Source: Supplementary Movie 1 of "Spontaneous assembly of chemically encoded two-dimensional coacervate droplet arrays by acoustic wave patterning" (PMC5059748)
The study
The authors mix a positively charged polymer (PDDA) with ATP in water inside a custom acoustic device and study the material that forms. Such mixtures can separate into coacervate, a dense, polymer-rich liquid phase in a watery surrounding. There are no cells or organisms.

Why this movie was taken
It follows one preparation over time in the acoustic field. ATP (100 µl, 25 mM) is injected into PDDA (1 ml, 2.5 mM monomer, 100-200 kDa) in a square chamber with a PEG-coated glass floor. Two pairs of facing transducers at right angles run at 6.76 and 6.78 MHz (10 V), giving sound wavelengths of about 219 and 218 µm. Single grey panel, optical microscopy, no fluorescent marker. The recording covers 45 min, played at 80 times real speed and 16 frames per second, so about 5 s per frame; roughly half the frames are repeats. No clock or scale bar is visible in the frames supplied.

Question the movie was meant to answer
What appears in the chamber after mixing in the acoustic field, where, and how do its size, number and arrangement change with time?

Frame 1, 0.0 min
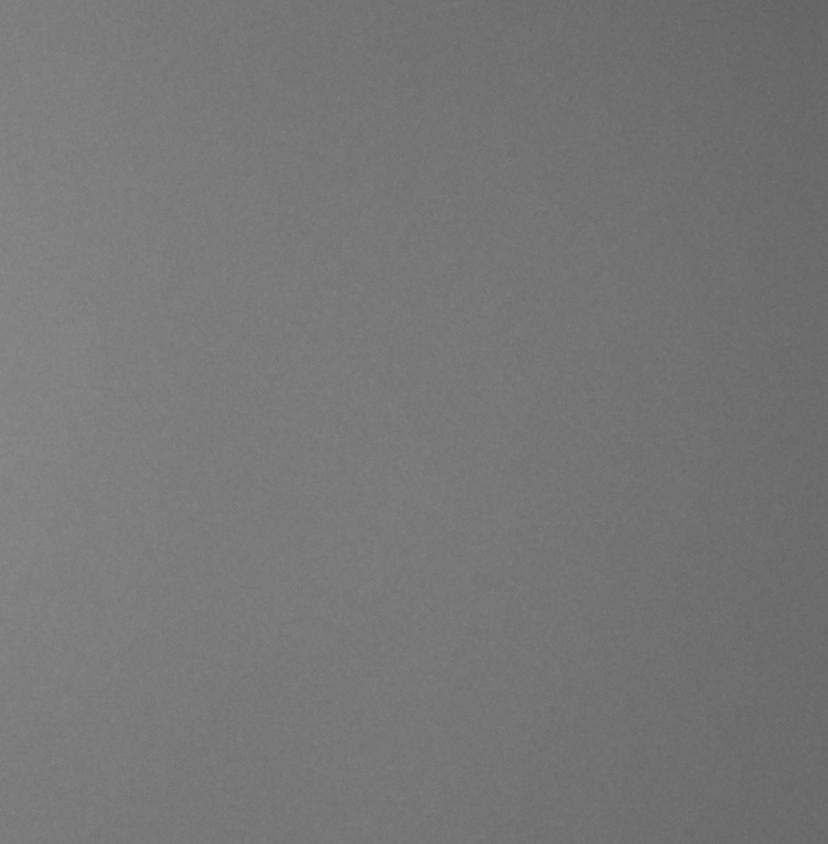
The system is a cell-free mixture built on charge attraction. PDDA is a long chain with a positive charge on each repeat unit, and ATP is a small anion carrying up to four negative charges near neutral pH. In other work, such partners pair up and release their small counterions, and the mixture separates into coacervate droplets rich in polymer and nucleotide, within a dilute watery phase. Because the droplets are liquid, they can fuse on contact, and left alone they usually coarsen irregularly and settle. Here the PEG coating should limit their spreading on the glass.

The experiment asks whether sound can organise this process. Two crossed standing waves should push droplets that are denser or stiffer than water toward pressure nodes half a wavelength apart, about 109 µm in each direction, so a square lattice is the expectation to test.

At this moment the chamber shows no resolved coacervate: the field is featureless even in the close-up, with no droplet edges and no periodic pattern, and the smooth shading across it looks like uneven illumination. Either ATP has not yet reached this region, or any droplets are still too small or too out of focus to resolve. This frame cannot separate those possibilities.

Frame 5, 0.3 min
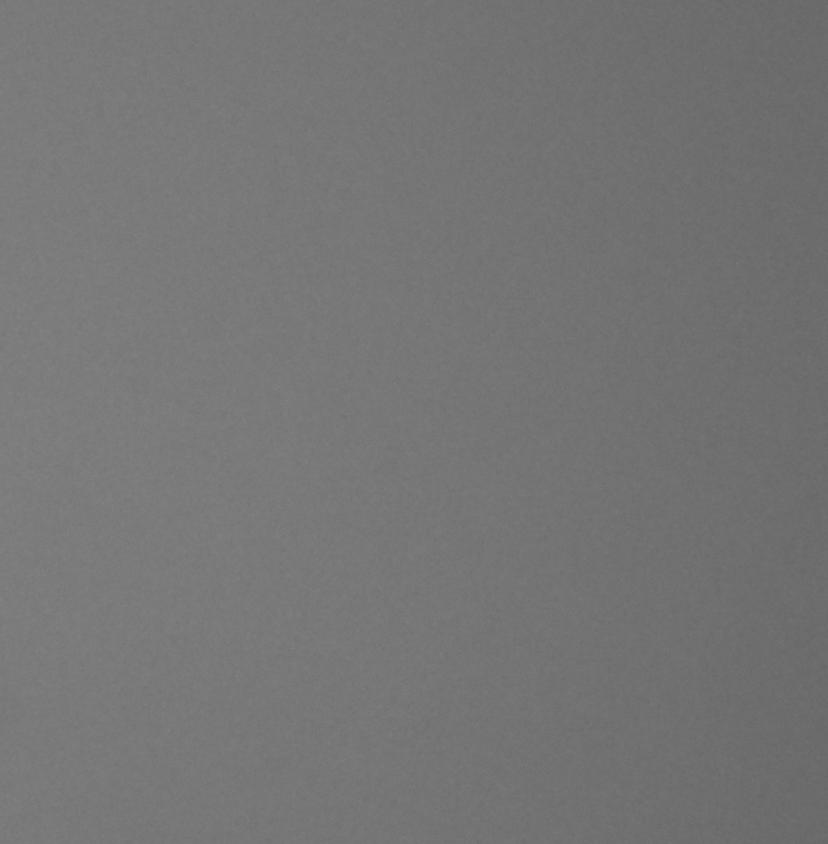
The mixture still shows no resolved coacervate after about 20 seconds: no droplet edge, grain or periodic band has appeared, and the broad brightness shifts rise and fall without a trend, so they don't count as evidence of phase separation.

This blank stretch says little about the chemistry itself. In other work, oppositely charged partners pair and begin to separate within seconds or less once they meet, so slow binding is an unlikely cause of the delay. Transport is a better candidate: a small molecule like ATP needs roughly 20 minutes to diffuse one millimetre, so its early arrival here would depend on flow from the injection. Equally, a fine suspension of tiny droplets may already fill the liquid unresolved. Sound would gather such droplets poorly, because the acoustic force scales with droplet volume while drag scales only with radius, so they would need to grow before a lattice could show.

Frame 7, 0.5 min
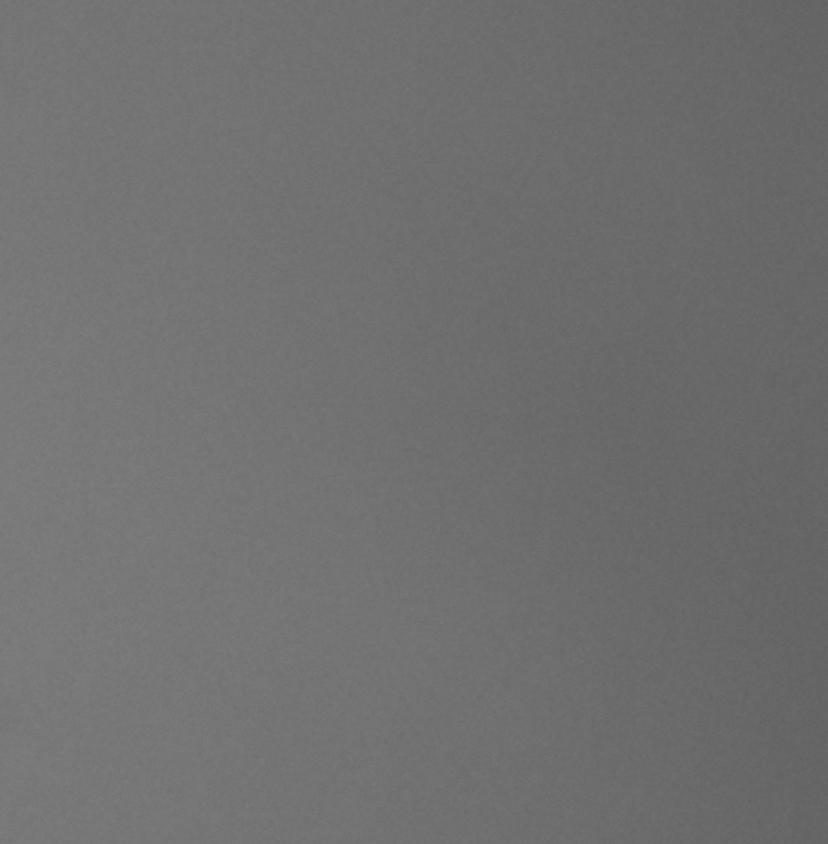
The mixture still shows no resolved coacervate at about half a minute: no droplet edges have appeared, and no banding hints at material gathering at the pressure nodes.

The liquid dims slightly across the two steps of this interval, a little more on one side of the chamber. A cloud of droplets too small to resolve would scatter light and could dim the view this way, and its patchiness could follow ATP-rich liquid carried by the injection flow. But the change is smooth, faint and comparable to the earlier brightness shifts, so uneven or drifting illumination explains it equally well. Turbidity from coacervation would become the better reading if the dimming continued, or if grain emerged from it. For now the frames set only a limit: any coacervate present has not grown or collected enough to be seen.

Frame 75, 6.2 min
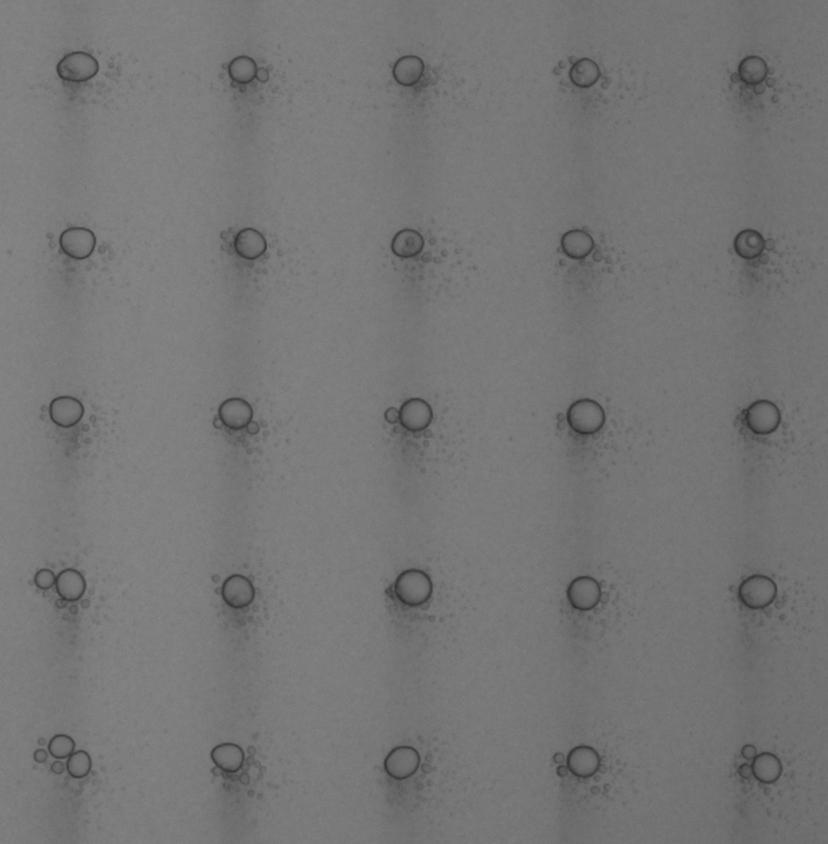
The mixture has separated into coacervate, and the acoustic field has sorted it into a square lattice. Clusters of small droplets appear at all 25 nodes in view within a single roughly 5 s step at 1.8 minutes, with no trace of the pattern just before, and the sites have stayed put since. The first clusters already hold droplets up to about 10 µm wide and then change only slowly, so they probably did not assemble in that step. A focus change or a gap in the recording more likely revealed material gathered earlier, so the true start of trapping is not seen.

Each node now works as a collection point. One main droplet has enlarged at most sites as its crowd of satellites thinned, and touching pairs in the first column have become single droplets, so fusion drives at least part of the growth. If the spacing is the expected 109 µm, main droplets are now roughly 21 µm across, about double their first visible size. Some neighbours still touch without merging, so film drainage probably slows fusion.

Hazy bands join nodes along one axis only, perhaps out-of-focus fine droplets held by unequal trapping or carried by streaming.

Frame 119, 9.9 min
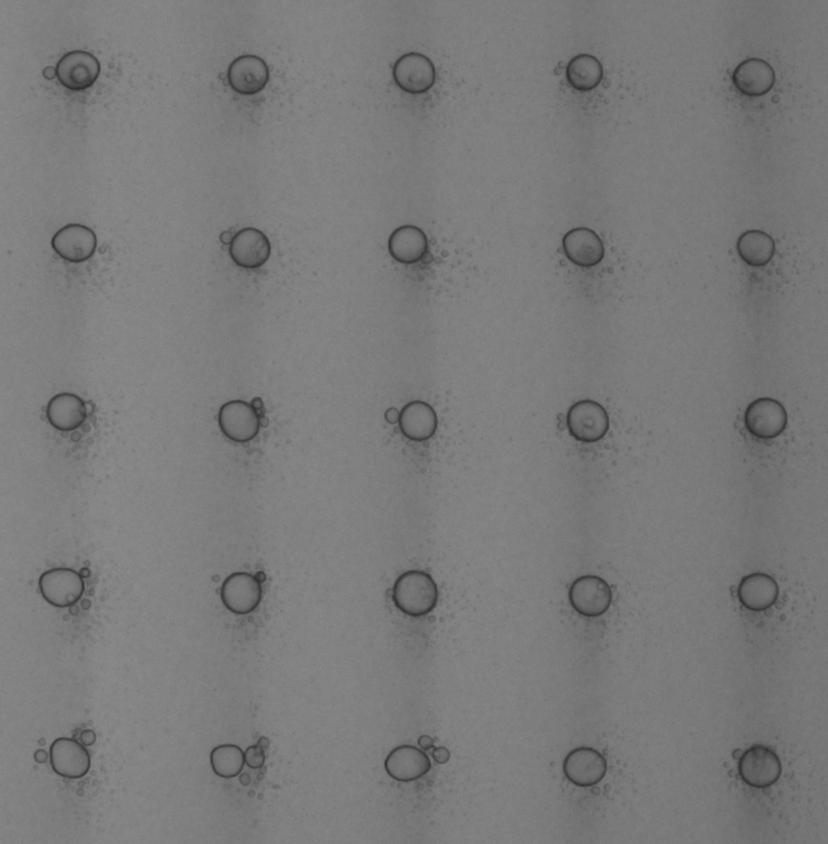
Coarsening now runs separately within each acoustic trap. All 25 sites in view keep their places and no main droplet crosses to a neighbour, so the standing waves appear to block the chamber-wide merging expected of free coacervate. Taking 109 µm spacing, typical main droplets have widened from roughly 21 to 26 µm, nearly doubling in volume if they keep their shape, and their sizes look more alike, perhaps because each trap draws on a similar catchment.

Fusion supplies part of this growth. In the first column, two touching pairs stayed separate for over a minute, then each became one droplet between 7.4 and 8.0 minutes, which fits slow film drainage followed by quick merging. A satellite beside the central droplet, however, has neither fused nor visibly shrunk, giving little sign of fast ripening through the liquid.

New small droplets beside several lower sites late on suggest continued delivery of fine coacervate. Lasting egg-shaped outlines at a few sites hint at floor pinning or uneven acoustic squeezing.

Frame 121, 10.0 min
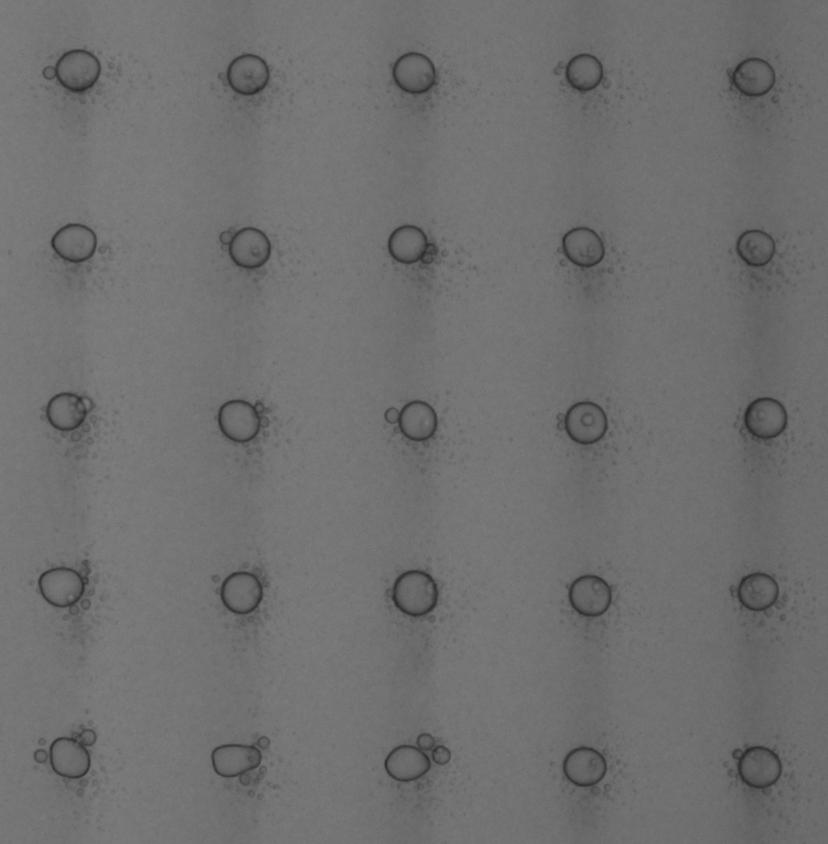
Fusion and delivery of small droplets are both feeding the traps while the lattice holds. In the bottom row, second column, the main droplet and its touching partner kept separate outlines until the last roughly 5 s step, then became one elongated droplet, about 31 by 21 µm if the spacing is 109 µm. The boundary between them has gone, but the merged droplet has not rounded up and its outer ends have scarcely moved. Surface tension would probably round a free droplet this small in under a second, as in many simple coacervates, so floor pinning is a likely brake; high viscosity or a fusion caught midway could also explain the shape.

Smaller droplets are turning over too. A ring seen within the top-left droplet disappears, as does a dark satellite in the fourth row, second column, while small droplets sharpen beside the second-row central site. Fine coacervate probably settles onto the main droplets and merges, though movement through focus could mimic this. Other rings persist, and could be overlying droplets or internal vacuoles.

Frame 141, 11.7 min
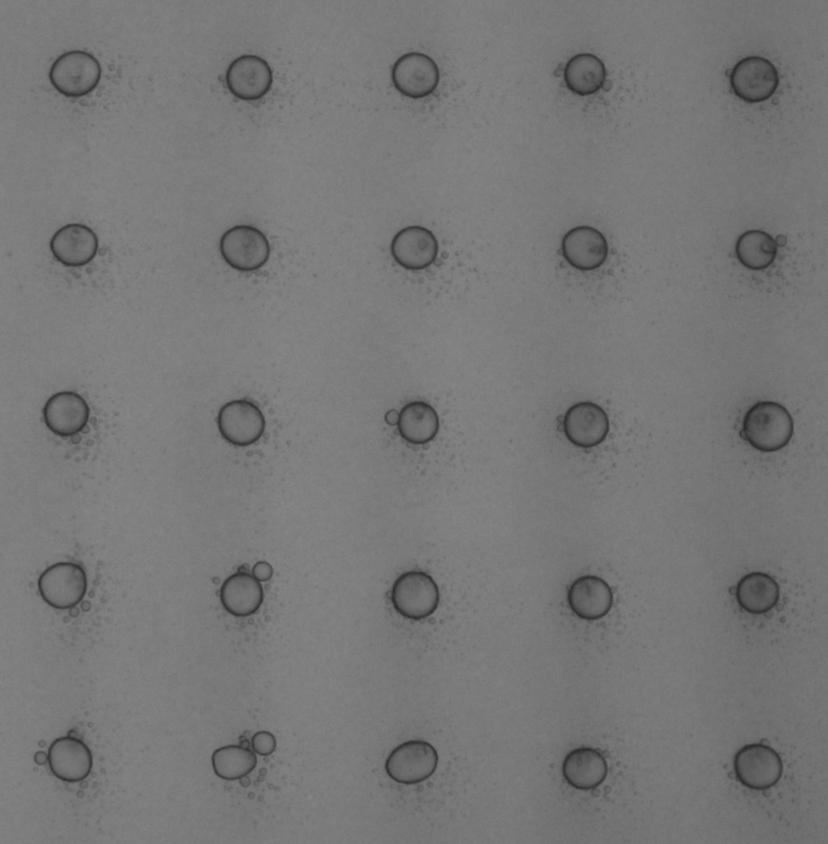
Coarsening within each trap is now running as a cascade: fine droplets collect beside the main droplet, build up into larger satellites, and these then merge into it. In the fourth row, first column, a satellite formed by 10.3 minutes and was absorbed between 11.2 and 11.5, leaving a larger, rounder main droplet. Partners at the second-row centre, third-row left and bottom-row centre were lost in similar abrupt steps, so contact remains slow and merging quick. Most main droplets reach roughly 27 to 32 µm on the assumed spacing, while all 25 sites hold.

The hazy bands along the columns lose more than half their contrast, mostly after 11 minutes, and the haze between them turns patchy. A change in trapping or streaming that spreads the suspended fine coacervate would produce this; using it up, or a focus change, could contribute. Rings and dark grains inside droplets come and go, which fits small droplets landing on top and merging.

The elongated bottom-row droplet in the second column has shortened only partly in over a minute, and the newly merged one beside it stays egg-shaped. A fusion caught midway now looks unlikely; floor pinning, acoustic squeezing or high viscosity remain possible.

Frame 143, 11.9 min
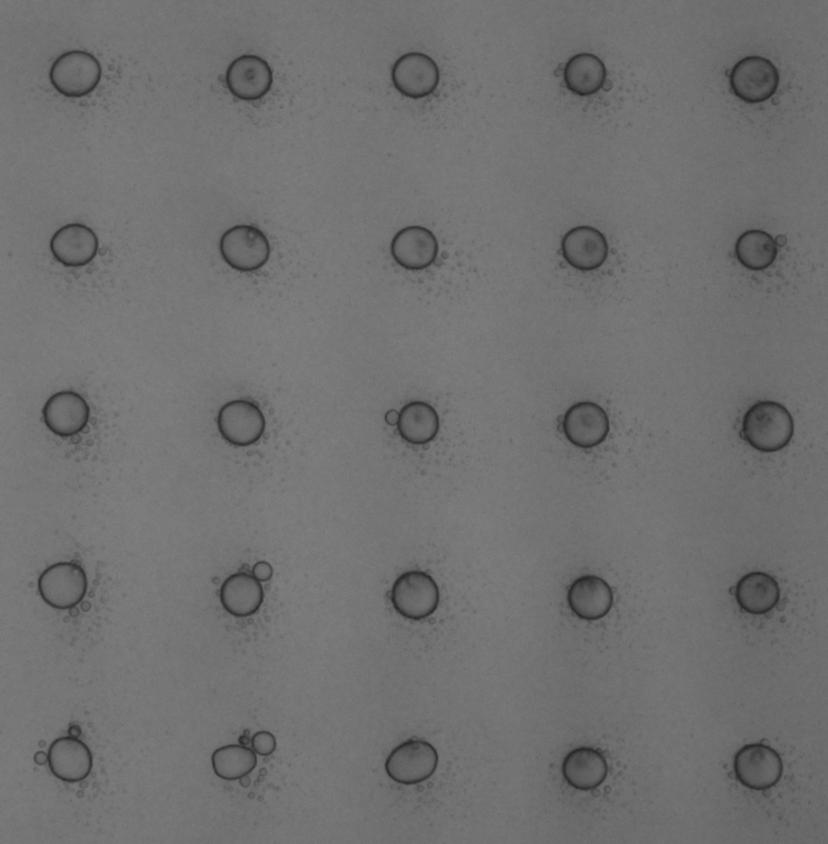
Fine coacervate keeps feeding the traps in small parcels, while the main droplets and the lattice hold over these roughly 10 seconds. In the top-left droplet, a dusky smudge gives way to a small bright-centred ring within about 5 seconds, and the ring is gone by the next step. At the second-row, second-column site, a diffuse smudge has just condensed into a similar ring near the droplet's edge. This order suggests that fine droplets resting on a main droplet first merge with each other, then into it. Short-lived internal vacuoles or movement through focus remain possible.

Such a parcel, about a fifth as wide as its host, would add only about 1% to its volume, so the lack of visible widening is expected. On the upper edge of the bottom-left droplet, a small satellite sharpens, probably assembling from the same fine supply.

The larger touching satellites remain separate and the two distorted bottom-row droplets keep their shapes, so film drainage and rounding are still the slow steps.

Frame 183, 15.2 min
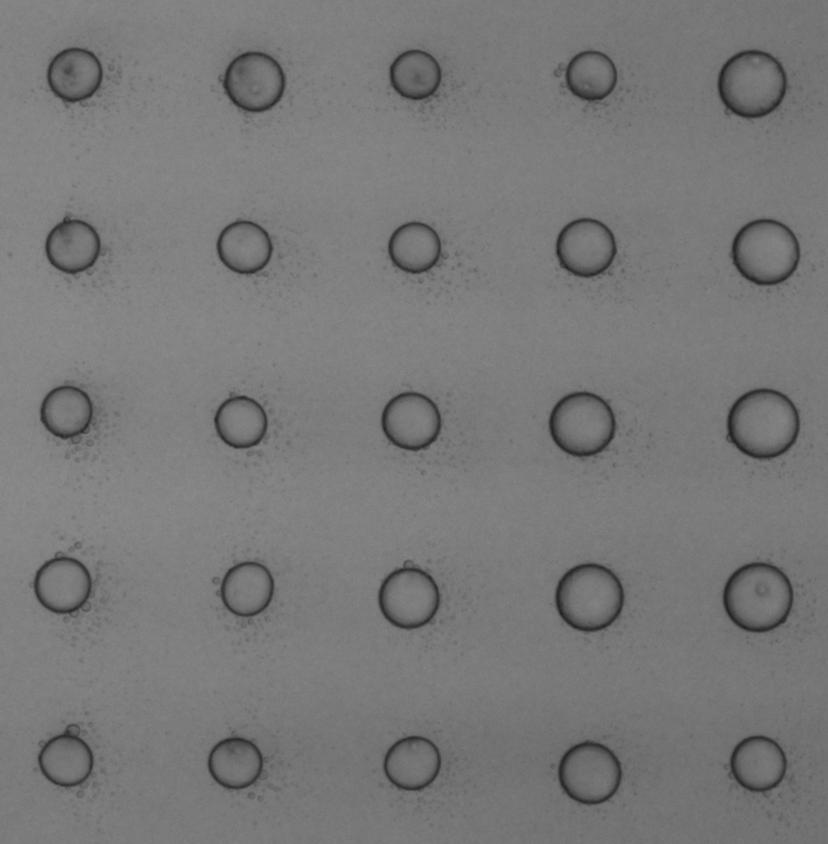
The traps are now fed unequally, and the suspension that feeds them has reorganised. The hazy bands along the columns break into patchy haze by about 12.5 minutes, and bands re-form along the rows by about 13.5. In a companion movie, finer coacervate stretches into lines when one transducer pair is switched off, so the balance between the two crossed waves may have shifted here; streaming could do the same, and nothing in view reports which.

All 25 sites hold, but over 3.3 minutes droplets in the two leftmost columns mostly widen to 33-37 µm (assumed spacing), while several on the opposite side reach 43-45 µm, some roughly tripling in volume if their shape is kept. None visibly shrinks to pay for this, so new coacervate must be arriving.

Growth on the fast side comes mostly between 12.5 and 14.6 minutes, during this change. In the second row, rightmost trap, a large overlying droplet is gone within one step at 14.3 minutes as its host jumps from 36 to 42 µm, so sizeable droplets probably settle from above and merge.

In the bottom row, second column, an overlapping partner persists for over a minute, then fuses by 14.2 minutes. Both distorted bottom-row droplets have nearly rounded, arguing against permanent pinning or fixed acoustic squeezing. Fine grains nearby remain unabsorbed.

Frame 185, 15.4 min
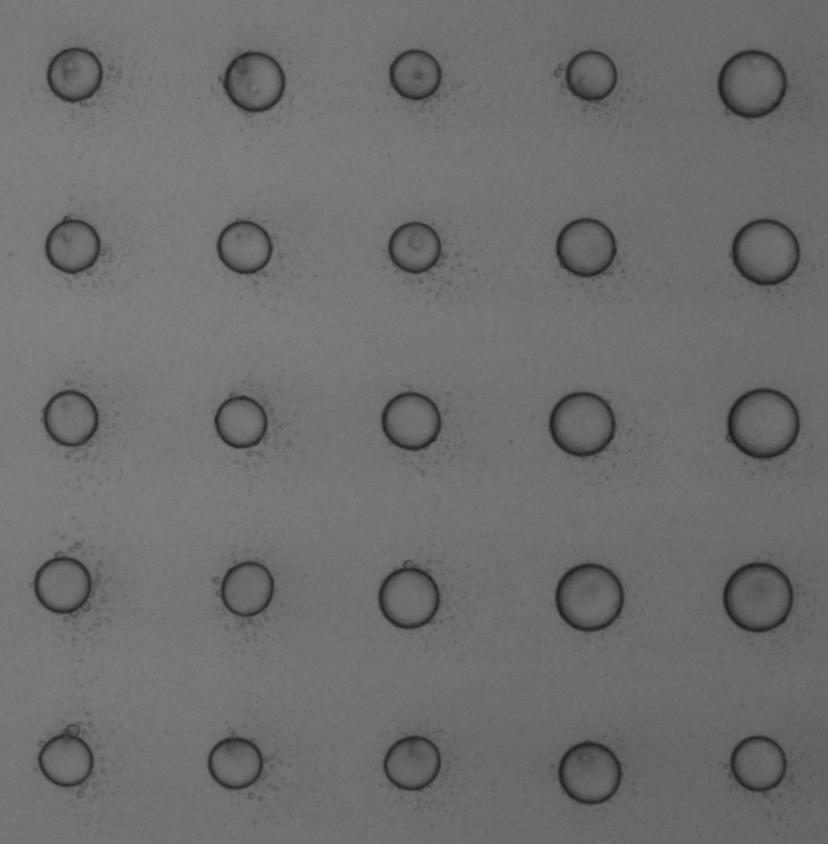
Fusion at the edge of a trap has now moved a main droplet as well as enlarging it. In the third row, first column, the droplet shifts about 5 µm (assumed spacing) toward the cluster of satellites at its lower edge. It is about 9% longer than wide some 5 s in, then about 6%, and a little larger, roughly 34-35 instead of 33 µm. Most of the cluster is gone, probably absorbed, though the shifted droplet could hide some of it.

Adding so little volume on one side should move the centre by less than 5 µm, and the droplet ends better aligned with its row. The merger therefore probably also freed it to slide toward the node, against firm floor pinning here. It lost most of the length of the joined pair within one step, so the slow relaxation of the bottom-row pair was probably not due to viscous coacervate alone, although slight elongation remains.

Other main droplets hold their sizes. Fine parcels still turn over: the ring in the fourth-row, rightmost droplet fades, while one forms at the second-row centre.

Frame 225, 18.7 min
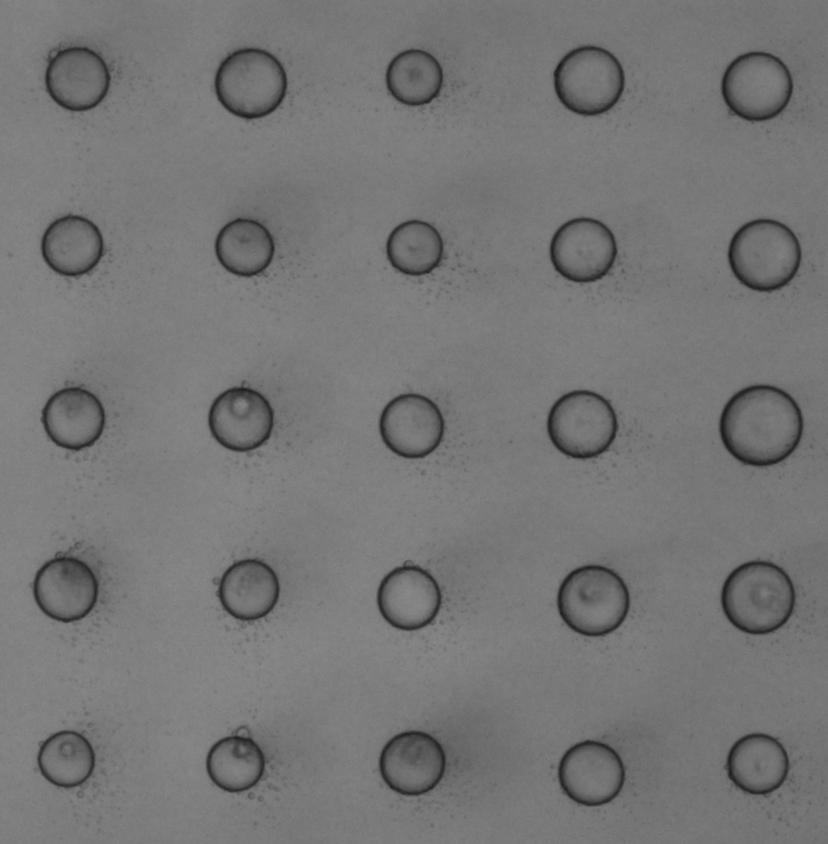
Coarsening now proceeds in separate bursts at individual traps, and all 25 sites hold. In the top row, fourth column, the droplet widens from about 33 to 44 µm (assumed spacing), roughly 2.5-fold in volume if shape is kept, mostly in two steps before 16.0 and between 17.1 and 17.6 minutes. The third-row, rightmost droplet steps from about 46 to 51 µm in the latter interval.

Rings look increasingly like droplets resting on their hosts. At the second-row, second-column site one enlarges and persists about two minutes, then is gone by 18.7 minutes as the host widens; an emptying vacuole should not enlarge it. The gain exceeds the ring's probable volume, so other coacervate must have joined.

Feeding is patchy in time rather than fixed to one side: over this interval all five columns gain similar volume, and several left-hand droplets grow to 39-45 µm. The haze aligned along the rows breaks up after about 17.5 minutes into oblique streaks, probably as the flow or trapping of the suspended coacervate changes. Haze also precedes widening at the top-row, second-column site, which suggests that this loosened material is approaching the traps out of focus, probably from above.

